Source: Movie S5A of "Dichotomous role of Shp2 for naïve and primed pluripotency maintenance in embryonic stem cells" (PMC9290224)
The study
The authors study the phosphatase Shp2 in mouse embryonic stem cells (ESCs) in two pluripotent states, naïve and primed, using knockdown and a chemical Shp2 inhibitor under different culture conditions.

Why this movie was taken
It shows a dual-reporter ESC line (Oct4-ΔPE-GFP/ΔDE-RFP) in the LIF only condition, without the Mek1 and Gsk3β inhibitors; the frames are labelled "Serum+LIF". No Shp2 inhibitor is listed for this movie. Companion movies show other media, with or without the inhibitor. Green (GFP) reports activity of the Oct4 distal enhancer, used as the naïve marker; red (RFP) reports the proximal enhancer, used as the primed marker; cells with both are called intermediate. The line is kept on feeder cells, which carry no stated label. Single panel, live fluorescence imaging, green and red merged. The methods state one image per hour; no clock is printed, and the total duration is not stated. The file has 50 frames, about 48 distinct. Scale bar 500 µm.

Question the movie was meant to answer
How do the green and red signals of these cells behave over time in medium with LIF only?

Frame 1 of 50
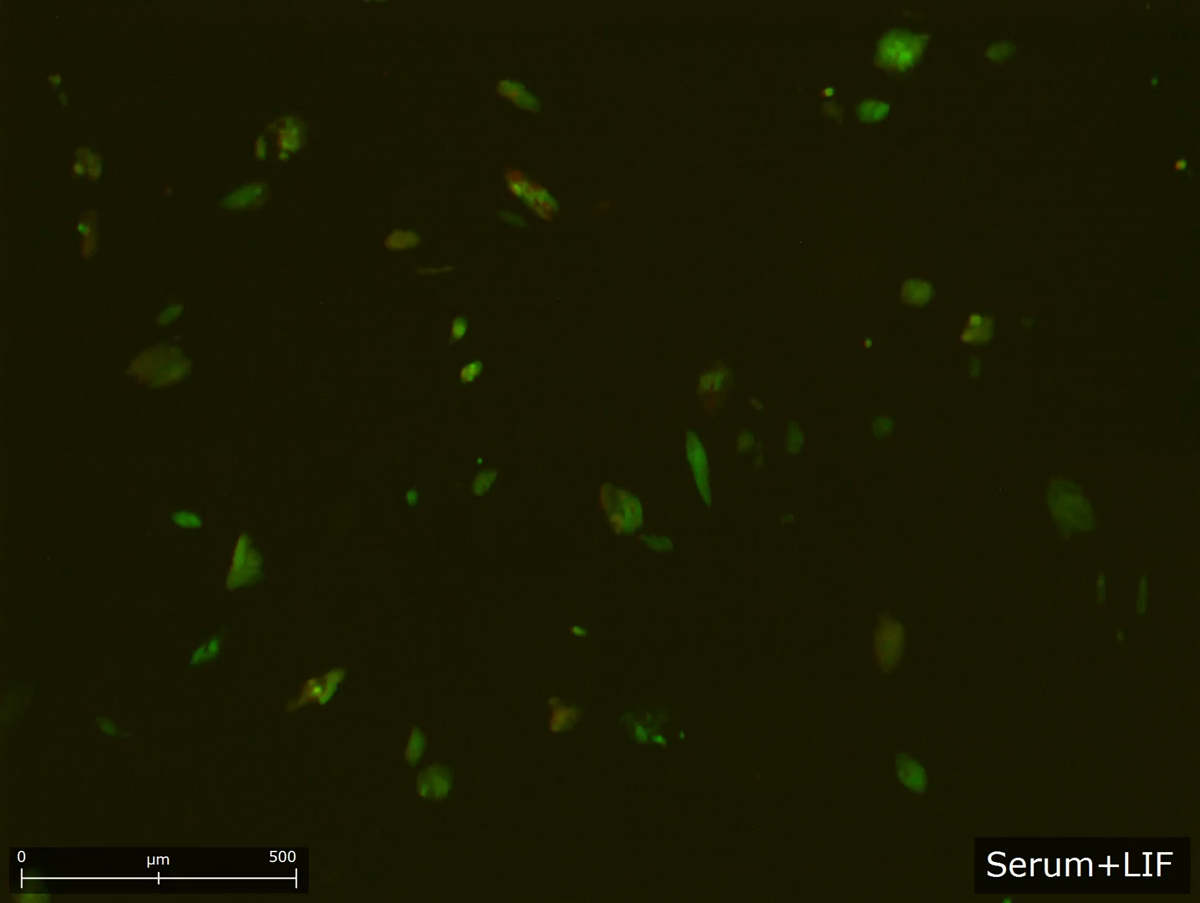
Mouse ESCs are growing here as small, separate colonies, and each cell reports which enhancer is driving Oct4. GFP lacks the proximal enhancer, so it reads the distal enhancer used in the naïve state; RFP lacks the distal one and reads the proximal enhancer favoured by primed cells. In other work, LIF sustains self-renewal through JAK–STAT3, while the cells' own FGF4 drives Mek–Erk signalling toward priming. Shp2 sits between the two, promoting Ras–Erk and restraining STAT3. With no Mek1 or Gsk3β inhibitor, and no Shp2 inhibitor listed, both pathways should be free to act, so the movie asks how the balance settles under LIF alone.

At the start, distal-enhancer activity dominates: most colonies, tens of micrometres to about 100 µm across, carry mainly GFP. Several also carry RFP, some throughout as an intermediate blend, others in patches beside GFP-rich cells, so neighbours within one colony already differ in state. Clearly RFP-only colonies are scarce. The compact, smooth-edged shape of many colonies fits tight cell–cell adhesion. The wide gaps between them probably contain unlabelled feeders, which this fluorescence cannot show. Both proteins are probably long-lived, so their levels may trail enhancer switching by hours.

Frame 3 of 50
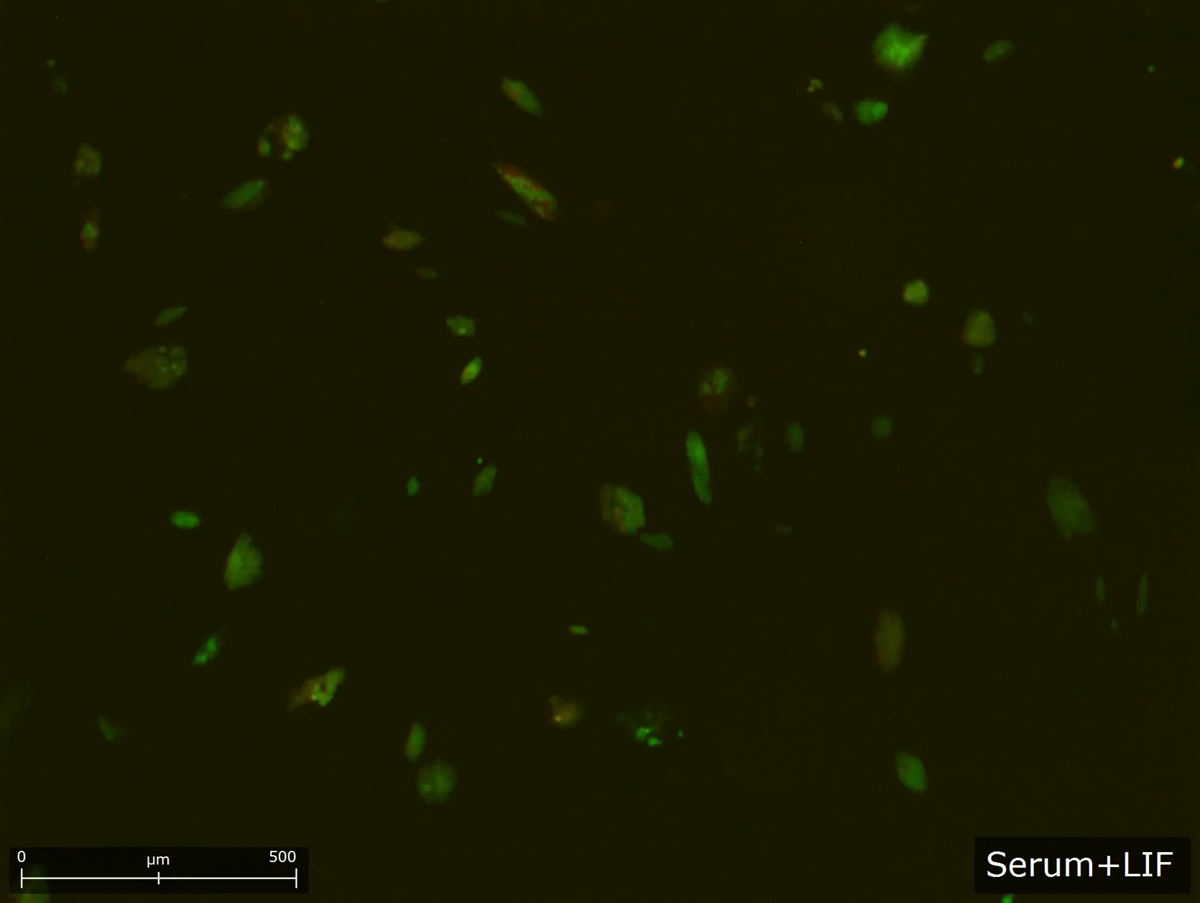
The colonies are remodelling faster than they are changing state. Over roughly one hour of new imaging, because the first two frames are the same picture, the balance of distal- to proximal-enhancer reporter is unchanged: GFP still dominates, and the mixed colonies stay mixed. That fits stable fluorescent proteins, and an interval much shorter than a state transition would probably need.

The cells themselves are active. One small, rounded, GFP-bright cluster has spread into a wider, dimmer patch, probably because flattening thins the cells rather than because the distal enhancer shut off. The strongly mixed colony has lengthened, with RFP-rich cells still along its edge beside GFP-rich ones, so cells are shifting or spreading while keeping their separate states. Bright, round spots have appeared within a large intermediate colony and disappeared from another; these could be cells rounding up for division, or dying cells, but fluorescence alone cannot decide. Colony growth is not yet clear.

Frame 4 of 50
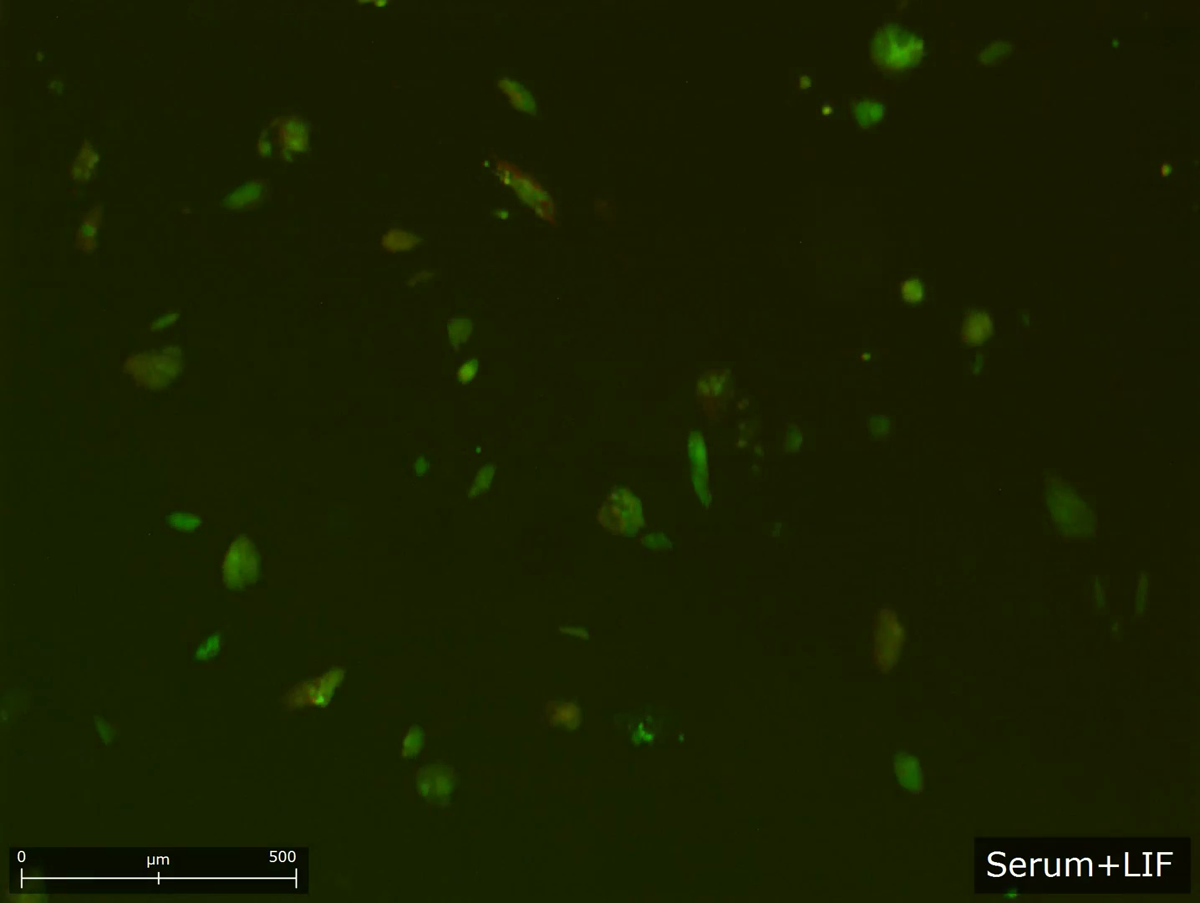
The colonies keep remodelling without an evident change of state: over this interval, about an hour at the stated rate, most still carry mainly GFP and the mixed ones stay mixed. The background also rises slightly in the green channel, so a small greenward shift would not show stronger distal-enhancer activity.

The round bright spots in the large intermediate colony have already gone, leaving a smooth colony of similar size. That brief appearance favours cells rounding up for mitosis and flattening again over dying cells, although no daughter pair is resolved and shed cells remain possible.

Elsewhere, a thin, dim GFP cell beside the elongated mixed colony has apparently contracted into a small bright dot, and a faint neighbour of a GFP-rich colony has done much the same. Rounding concentrates the existing reporter, so this brightening need not mean new expression; division, detachment or death could each cause it. Net colony growth is still not evident.

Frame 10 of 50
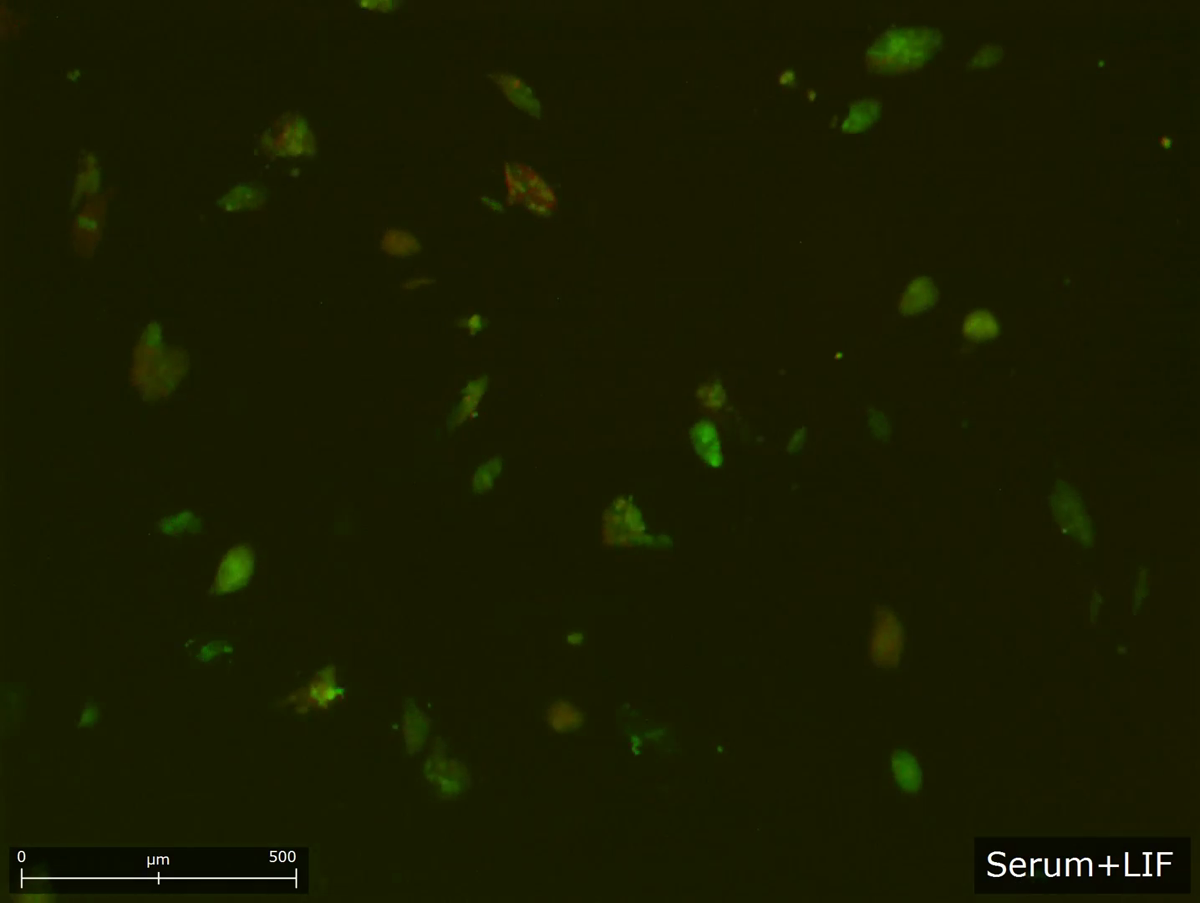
Small colonies are now growing partly by joining, because their cells migrate and adhere where they meet. Over about six hours, one GFP-positive cell or small cluster travelled to an elongated neighbour and merged with it. Another became a GFP-rich cap on a large intermediate colony, and the central mixed colony joined the GFP-positive group beside it. E-cadherin probably holds these contacts. Such mergers can create mixed colonies without any cell switching enhancers.

The cells also alternate between spreading and compaction: a compact bright cluster expanded and dimmed, while an elongated GFP colony shortened and brightened. The thin cell that rounded up beside the strongly mixed colony has apparently spread again, arguing against death there. A GFP-bright group low in the field has broken into scattered fragments, probably dying or detaching.

GFP still predominates, but proximal-enhancer activity is starting to gain in the mixed colonies. Against their local background, RFP brightened by about a quarter to a third in the strongly mixed colony, while its GFP dimmed; a round intermediate colony also gained RFP, with no merger to explain it. The compact GFP-rich colonies hardly changed their balance, so the states are beginning to diverge.

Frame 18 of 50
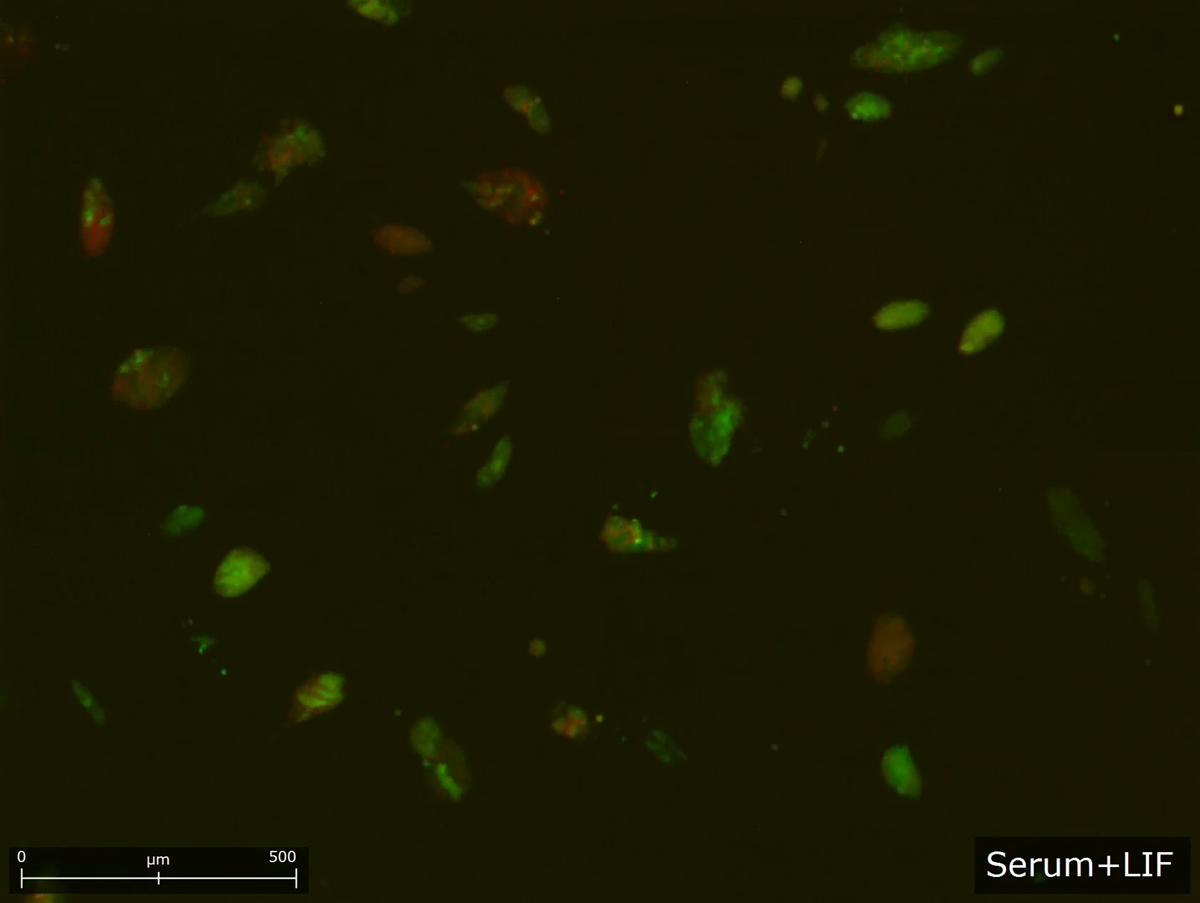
Proximal-enhancer activity keeps rising in a subset of colonies, while the distal enhancer stays active in most. Over about seven hours, RFP strengthened at one end of an elongated mixed colony and in two rounder intermediate colonies, and its total grew in the strongly mixed colony as that widened. In one round intermediate colony, total RFP nearly doubled and area grew by about half while total GFP stayed level, so existing GFP was probably being diluted by growth as the distal enhancer quietened. GFP-rich neighbours did not redden to match, suggesting a local shift, perhaps through uneven Erk signalling, although selective growth of RFP-positive cells could contribute.

Several colonies have enlarged, probably by division. In one compact intermediate colony, a bright sphere about 25 µm across rounded up, swelled to roughly 40 µm over two hours and was reabsorbed as the colony elongated; that is large for a single ESC, so several cells may have rounded up and respread together, and mitosis is only one possibility. Mergers also continue, with a mixed colony and its GFP-rich neighbour now forming one mass whose two reporter domains remain distinct. Loss accompanies growth: a small GFP-positive cell or cluster beside this mass broke into scattered dots, probably dying.

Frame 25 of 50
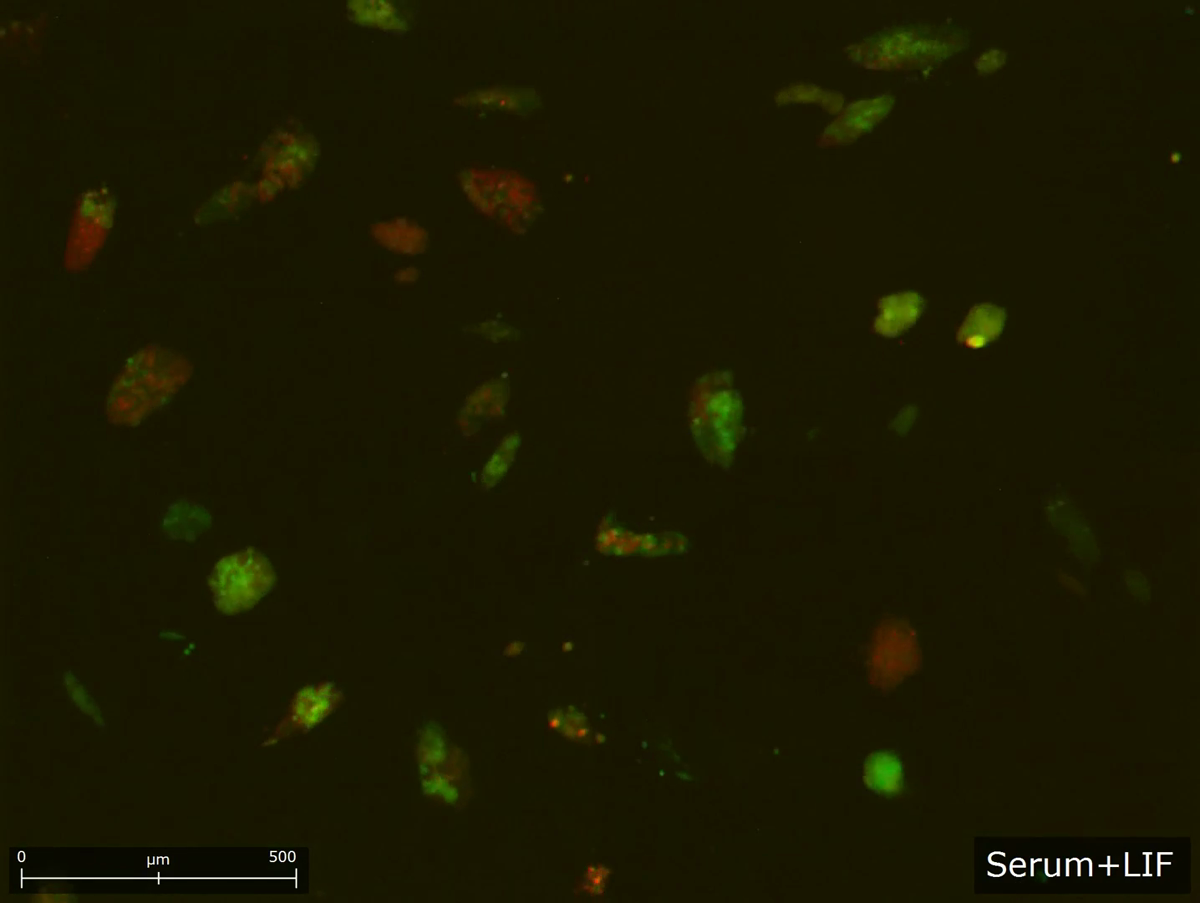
The population is splitting further: proximal-enhancer activity keeps rising in some colonies while distal-enhancer activity holds in others. RFP now outweighs GFP in a formerly blended round colony, in a smaller one near the strongly mixed colony, and along most of an elongated one that keeps a GFP-positive tip. GFP per area is falling in the first and in the large intermediate colony, as expected if new distal-driven GFP no longer keeps up with growth. Strong GFP at the start did not fix the outcome: the colony that began brightest in GFP has flattened, dimmed and gained RFP-positive patches. By contrast, a compact GFP-bright colony has rounded up and brightened without gaining visible RFP. Sharing one medium, these colonies probably differ in local FGF–Erk signalling or in their starting state.

Within mixed colonies, cell movement complicates the reading. The GFP-rich cap on the large intermediate colony has broken up into speckles among RFP-rich patches, through intermingling, dilution of GFP or both, whereas the merged central mass keeps its two domains.

One isolated intermediate cell or tight pair stretched over a few hours and resolved into two round bodies about 100 µm apart, by division or separation. The large GFP-rich colony has enlarged, and two small intermediate cells or clusters have joined beside another.

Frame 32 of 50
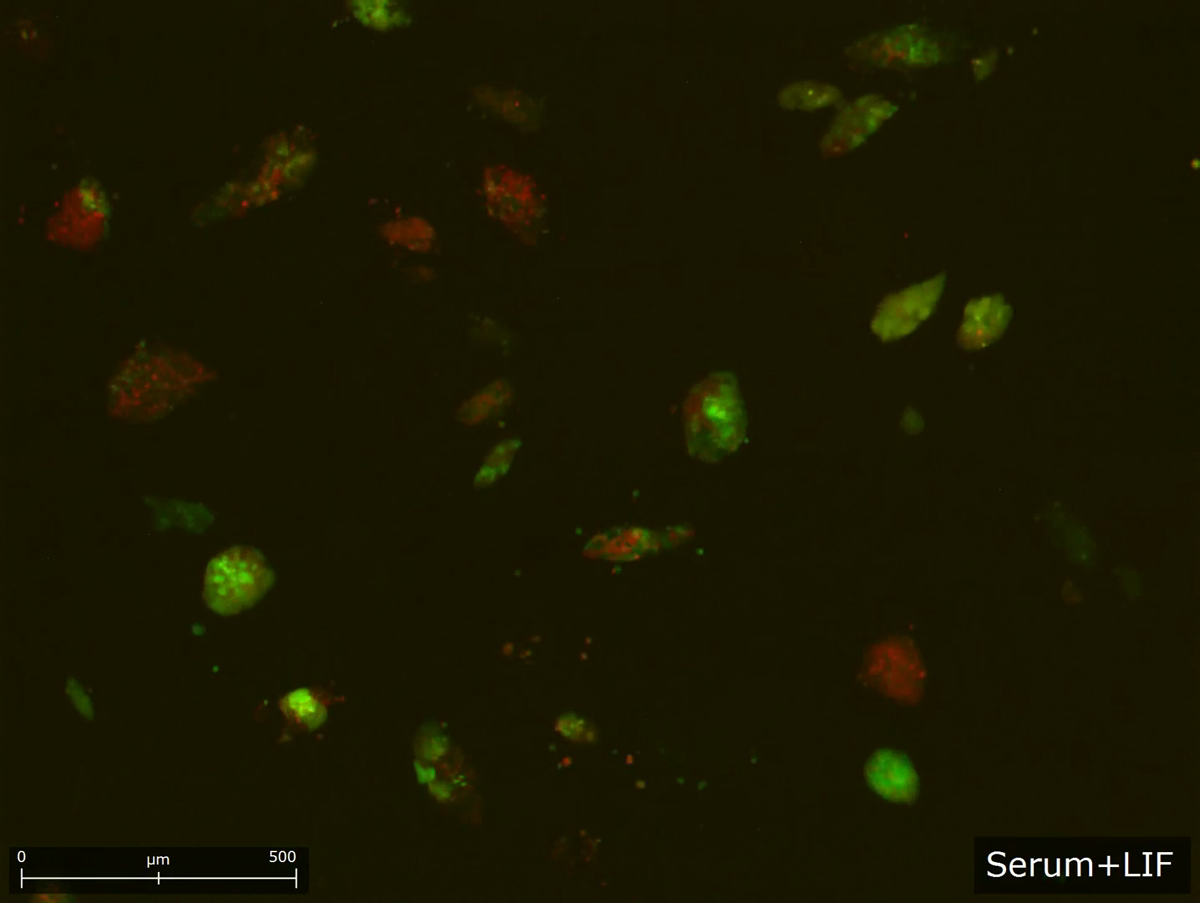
Cell loss is now shaping the mix of states, alongside enhancer activity and growth. A small intermediate colony shed its RFP-bright, rounded cells or fragments, leaving a compact, more GFP-rich remnant, so it shifted toward the naïve reporter probably without any cell switching. An RFP-rich cluster at the lower edge crumbled into faint specks. The two bodies I attributed at frame 25 to division or separation have also fragmented, making a dying cell or pair more likely than a productive division.

Survivors keep diverging. The GFP-bright round colony grew from roughly 85 to 100 µm across without visible RFP, and the large GFP-rich colony gained more than a third in total GFP. In the formerly blended round colony RFP intensified as GFP dropped. The large intermediate colony flattened and spread as its GFP speckles faded, and its total GFP fell by about a quarter, which dilution alone cannot explain; reporter decay without replacement, or loss of GFP-positive cells, must contribute.

In one mixed colony, GFP-rich cells tightened into a bright ball fringed by thin RFP-positive material, perhaps because adhesion differs between states; compaction alone could explain the brightening. The central mass still keeps both domains.

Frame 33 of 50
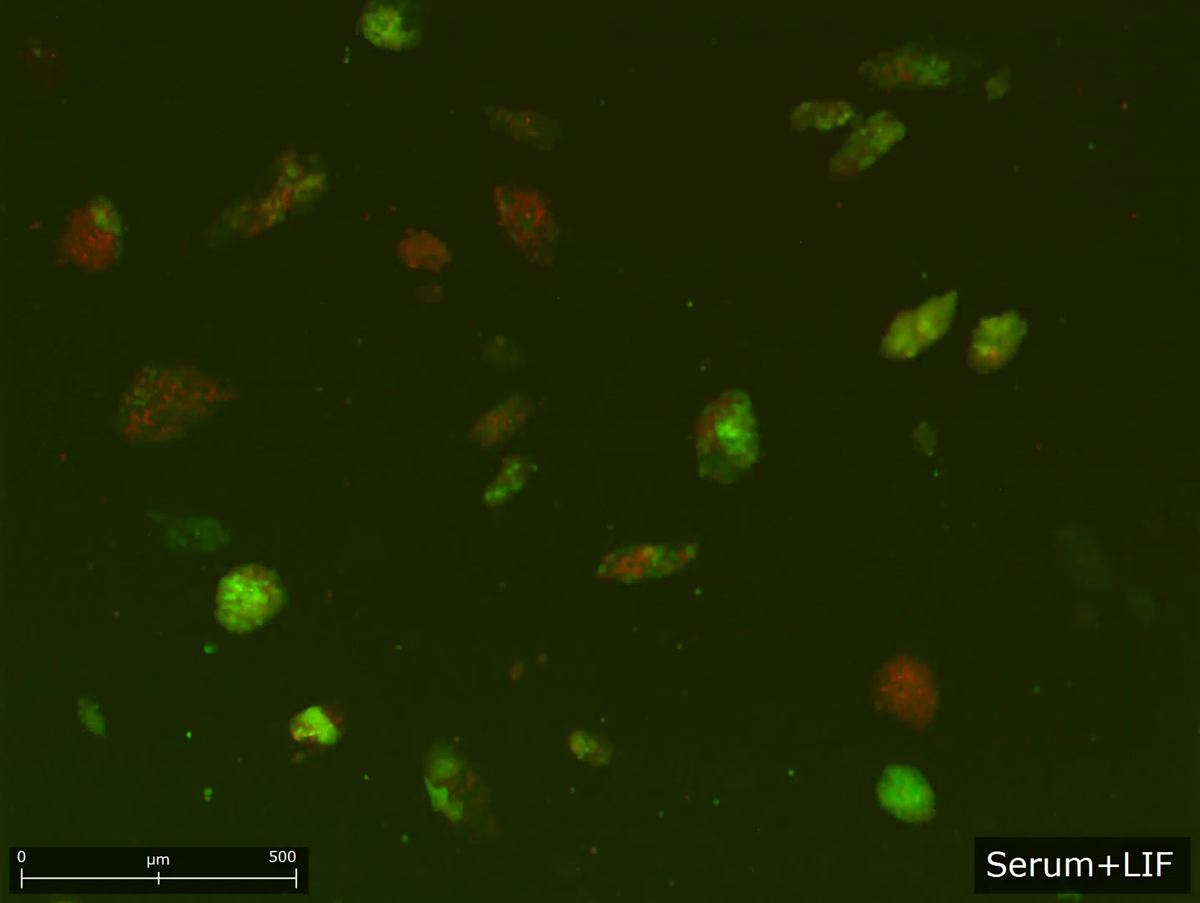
Loose, dying material has been cleared while the attached colonies keep their states. The RFP-bright fragments shed by the small intermediate colony are gone, the crumbling cluster at the lower edge has nearly vanished, and only a couple of the orange-red bodies above them remain, while other small specks are newly scattered. All colonies moved together and the background turned greener in the same step, so the plate was probably handled, perhaps for a medium change, and unattached debris was washed away or redistributed.

The compact GFP-bright ball also lost most of its thin RFP-positive fringe. That makes shed or weakly attached material likelier than the state-dependent adhesion I suggested at frame 32, although retraction is possible.

The colonies that stayed are adherent, and their reporter domains persist: the central mass remains two-part and the GFP-bright round colony shows no clear RFP. RFP looks weaker in several colonies, but with the greener background this does not establish falling proximal-enhancer activity.

